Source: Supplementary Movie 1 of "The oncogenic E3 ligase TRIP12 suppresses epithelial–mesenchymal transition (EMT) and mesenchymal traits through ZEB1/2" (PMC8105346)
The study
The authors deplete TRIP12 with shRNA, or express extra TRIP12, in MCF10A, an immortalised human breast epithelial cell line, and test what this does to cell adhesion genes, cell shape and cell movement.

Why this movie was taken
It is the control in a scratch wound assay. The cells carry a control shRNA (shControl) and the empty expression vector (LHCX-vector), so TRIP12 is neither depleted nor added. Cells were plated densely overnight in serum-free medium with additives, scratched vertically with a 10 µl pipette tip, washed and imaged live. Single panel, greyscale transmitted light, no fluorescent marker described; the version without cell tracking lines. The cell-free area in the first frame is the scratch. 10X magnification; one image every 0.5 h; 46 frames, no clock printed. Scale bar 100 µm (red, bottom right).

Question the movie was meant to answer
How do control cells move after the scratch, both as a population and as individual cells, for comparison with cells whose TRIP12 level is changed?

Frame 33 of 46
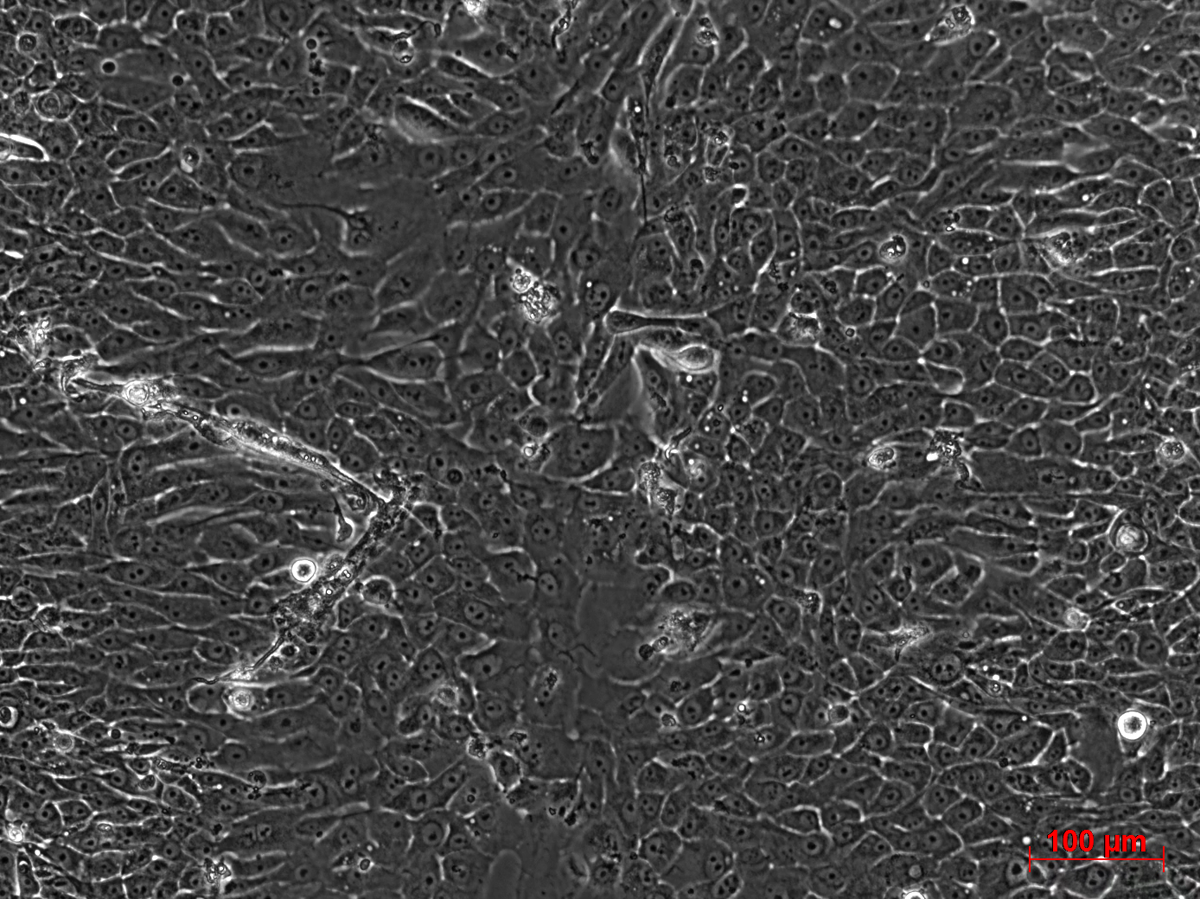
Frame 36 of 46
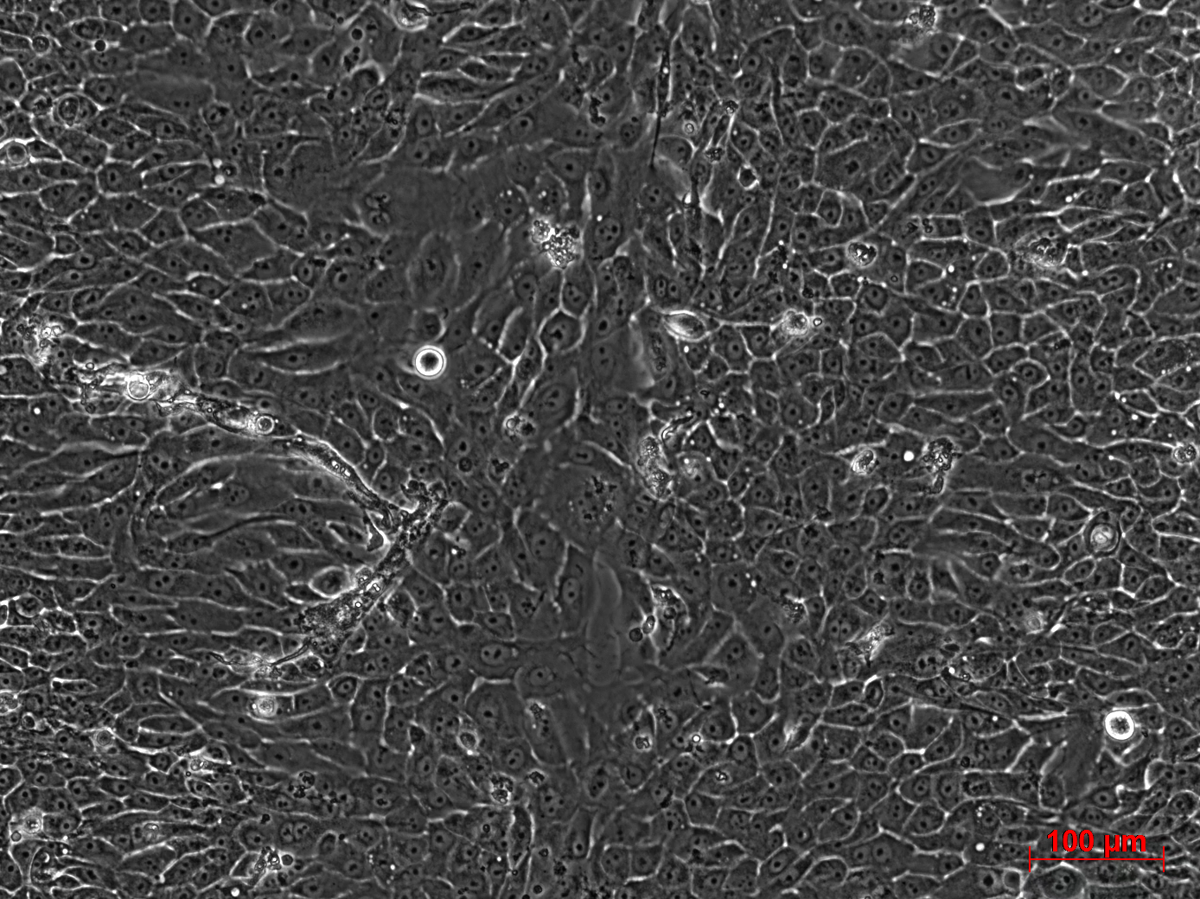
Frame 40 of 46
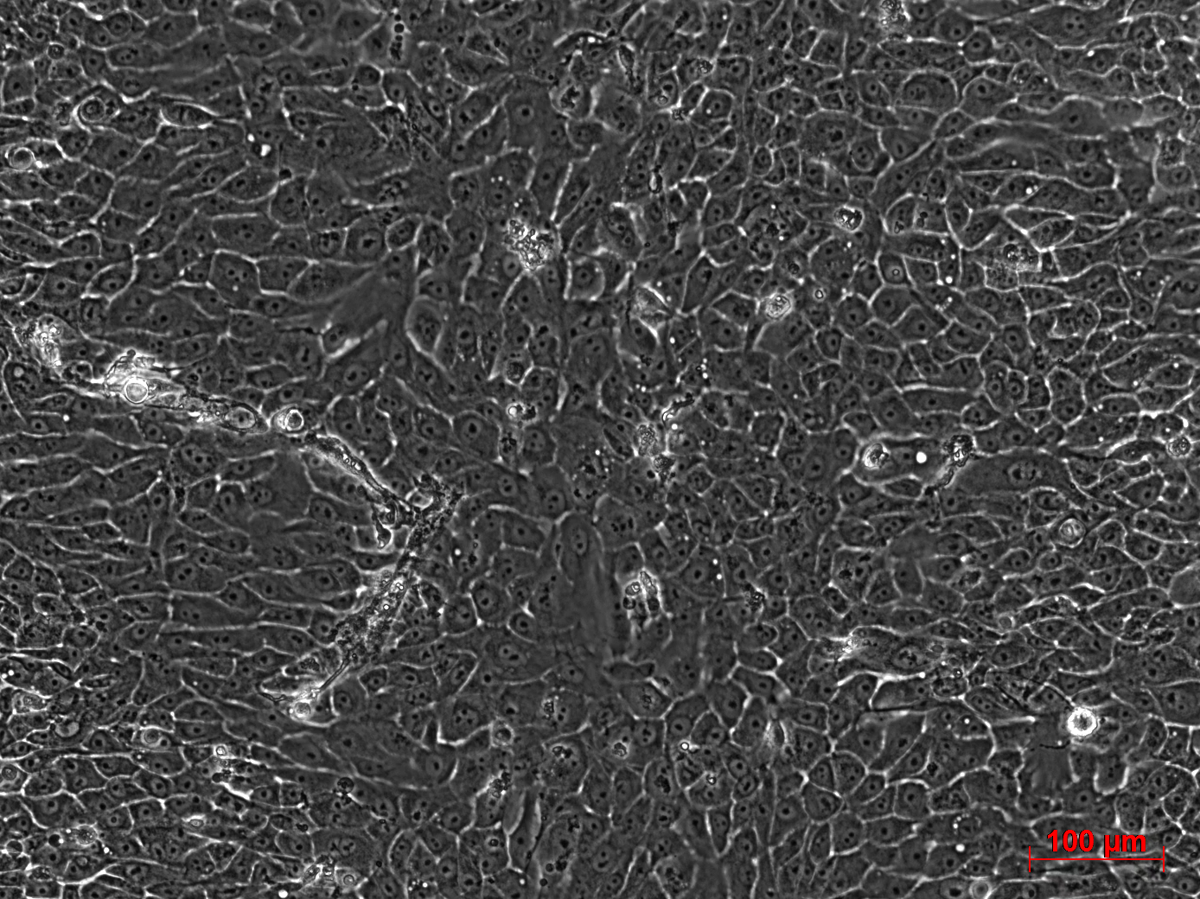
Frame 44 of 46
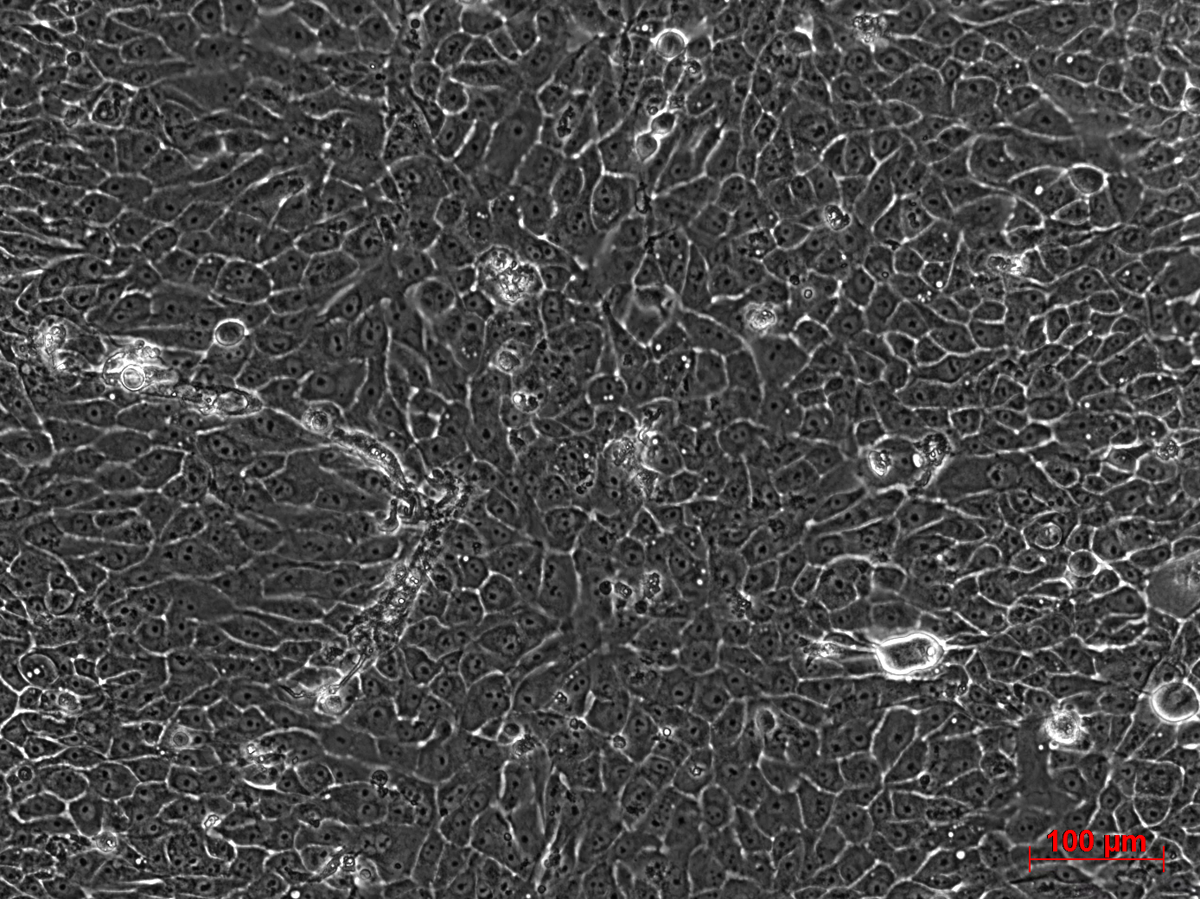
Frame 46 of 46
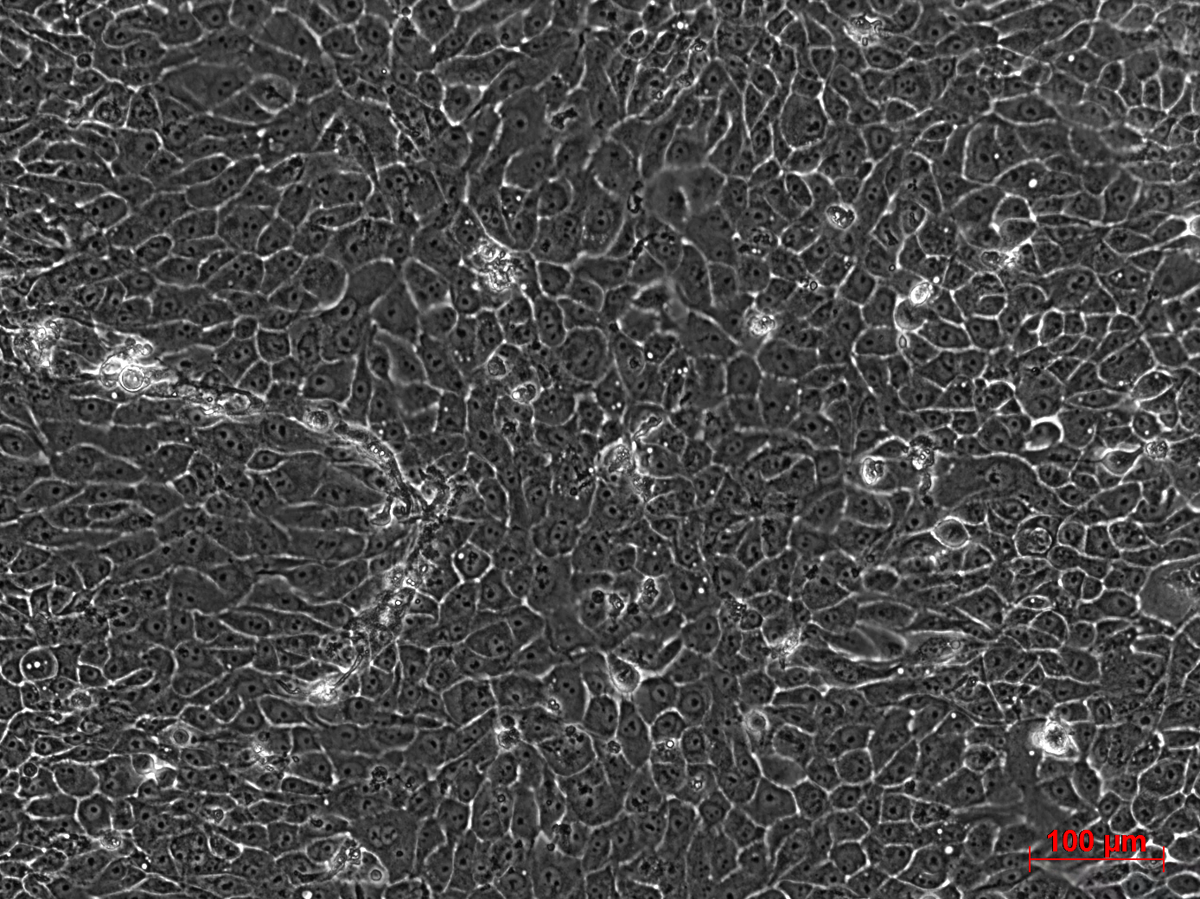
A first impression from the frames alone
Deeper tissue keeps moving about 50 µm toward the join after the front beside it has stalled. Seen: from frame 36 to about frame 43 the rear end of the lower arm moves roughly 45-50 µm toward the join and then stops. The apex shifts only about 5-15 µm and the main bright clump of the upper arm hardly moves, so the lower arm swings upright. The notes judged the inward drive mainly from the apex and so missed this late movement. Inference: the tissue behind the front shortens after closure, because stretched followers contract or keep crawling against stopped leaders. Advance would then run from front to rear, and relaxation from rear to front over about 3-4 h. The difference between the two arms also means shear inside one sheet.

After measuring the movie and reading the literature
After scratch closure, rear cells slow last
In two of two fully closing scratch movies of breast epithelial cells, cells near the join tended to slow first while cells further back kept moving in for a few more hours; why is untested.

What could not be tested comes first. The movie has no nuclear label, I did not measure density, division or force, and no control wound of the same cells was held open. The cause of the motion is therefore inference.

What is seen: the first reader's lower debris arm does keep moving after closure. From frame 36 to 44 its tip moves 48 µm, the apex 21 µm and the upper clump -2 µm. Cells just below the tip move 46 µm (n=12) and cells right of the apex 10 µm (n=6), so tissue carries the debris. The opposite sheet moves the other way in the same frames, which excludes drift. The apex is slowed, not stalled.

The debris is a partial window. The upper clump lags cells beside it, so the two arms do not measure shear. The lower arm also lies near the part of the scratch that closed last, and tissue there moves later at the same depth.

Across the whole left sheet, speed rises toward the edge while the gap is open (13 to about 30 µm/h) and falls toward the join by frame 36 (12-16 to 0-2 µm/h). Half-speed comes near frame 33 by the join and 38-42 at the rear, later at the rear in 4 of 4 bands. In the two movies that fully close, 3 of 4 sides show a delay above zero, about 0.9-2.9 h per 100 µm; the fourth (M1 right, 0.95) includes zero. The independent number is two movies.

Several measurements go against a simple story. Absolute speed thresholds are not monotonic with depth, columns at the join are noisy and were left out, and the lower-arm row slows almost uniformly. Compression near the join after closure is clear in M1 only on the left; the right front is about zero. Elongation falls in the left rear but little on the right. Four movies that did not fully close give 0 of 8 sides above zero, 1 of 8 reversed, and 4 of 8 positive but uncertain, so they neither repeat nor refute it. Some of their sides slow without closing, so a general slowdown may contribute.

The reader's front-to-rear slowing is partly supported. 'Shortening of the tissue behind the front' is not: rear gradient is near zero. Stopped leaders with arriving followers fits best, at about 50%.

The source paper's wound-assay figures (4 and 5), text passages and legends stop at the midpoint to closure. The nearest work opened is PMC9276766, where colliding tissues reverse flow from the boundary, then PMC4109844 on backward waves in wounds. What remains is a modest new case.

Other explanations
1. Stage drift: excluded, opposing sheet moves oppositely. <2%.
2. Debris sliding over still cells: excluded for the lower arm. The upper clump is a poor marker: -2 µm while cells just below moved +37 (n=13) and above +18 (n=10).
3. Lateral difference in closure time: contributes to this landmark pair. The bottom band halves its speed at frames 37-44 in the left rear against 36-38 for most of the middle band, and at the same depth displacement differs by row, for example 18 to 54 µm in the rearmost column of the lower rows. Share not measured; about 35% as the main reason for the tip/apex contrast.
4. Rear cells slower from the start, with a relative criterion giving an apparent delay: not excluded. Absolute thresholds weaken the pattern. About 25%.
5. Active or elastic shortening of stretched followers (the reader's mechanism): falling elongation is compatible, but rear du/dx is near zero after frame 35, so rear tissue itself hardly shortens. About 20%, untested.
6. Push from denser tissue or growth behind: density not measured. About 30%, untested.
7. Global slowdown: all depths reach about zero at frames 44-46 in M1. M4 left, still open in places, keeps its speed (8.8 then 10.3 µm/h), but M4 right falls 11.8 to 5.9, M10 left 10.3 to 5.9 and M9 right 8.8 to 4.4 without full closure, so a general slowdown is not excluded.
Rivals 4-7 are not exclusive.

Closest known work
Nearest opened: PMC9276766 (Heinrich 2022, passages). Identical epithelial tissues collide; velocity kymographs show convergent flow around the boundary turning divergent soon after, explained by density-gradient pressure. Same: velocity change beginning at the join after contact. Different: those tissues have free outer edges and flow reverses; here inward flow decays.
PMC4109844 (Zaritsky 2014, passages): backward waves of acceleration, stretching and coordination in wound assays, with a defined post-closure phase. Same: backward spread in a scratch. Different: acceleration rather than slowing in the passages read; figures and supplements not checked.
PMC5990758 (abstract only): backward velocity waves in freely migrating monolayers.
Work cited in PMC9276766 as ref. 33, on waves of deformation and traction long after collision, was not found or opened and may be closer.
Left as new: only a depth-graded slowing timed at about 1 h per 100 µm in MCF10A scratches, 2 movies.

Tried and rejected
Stage drift: rejected.
Sliding debris: rejected for the lower arm.
Sharp stop front of fixed speed: not supported; absolute thresholds are not monotonic.
Shear read from the two debris arms: rejected as evidence, because the upper clump lags its neighbouring cells.
Symmetric compaction in both sheets of M1: not supported; right front du/dx is about zero after frame 37.
Loss of the delay on TRIP12 depletion: withdrawn; open wounds, weaker tracking, 1 of 8 sides reversed and 4 of 8 positive but uncertain.
Not run: nuclear tracking, density and mitosis counts, and a fit that models starting speed.

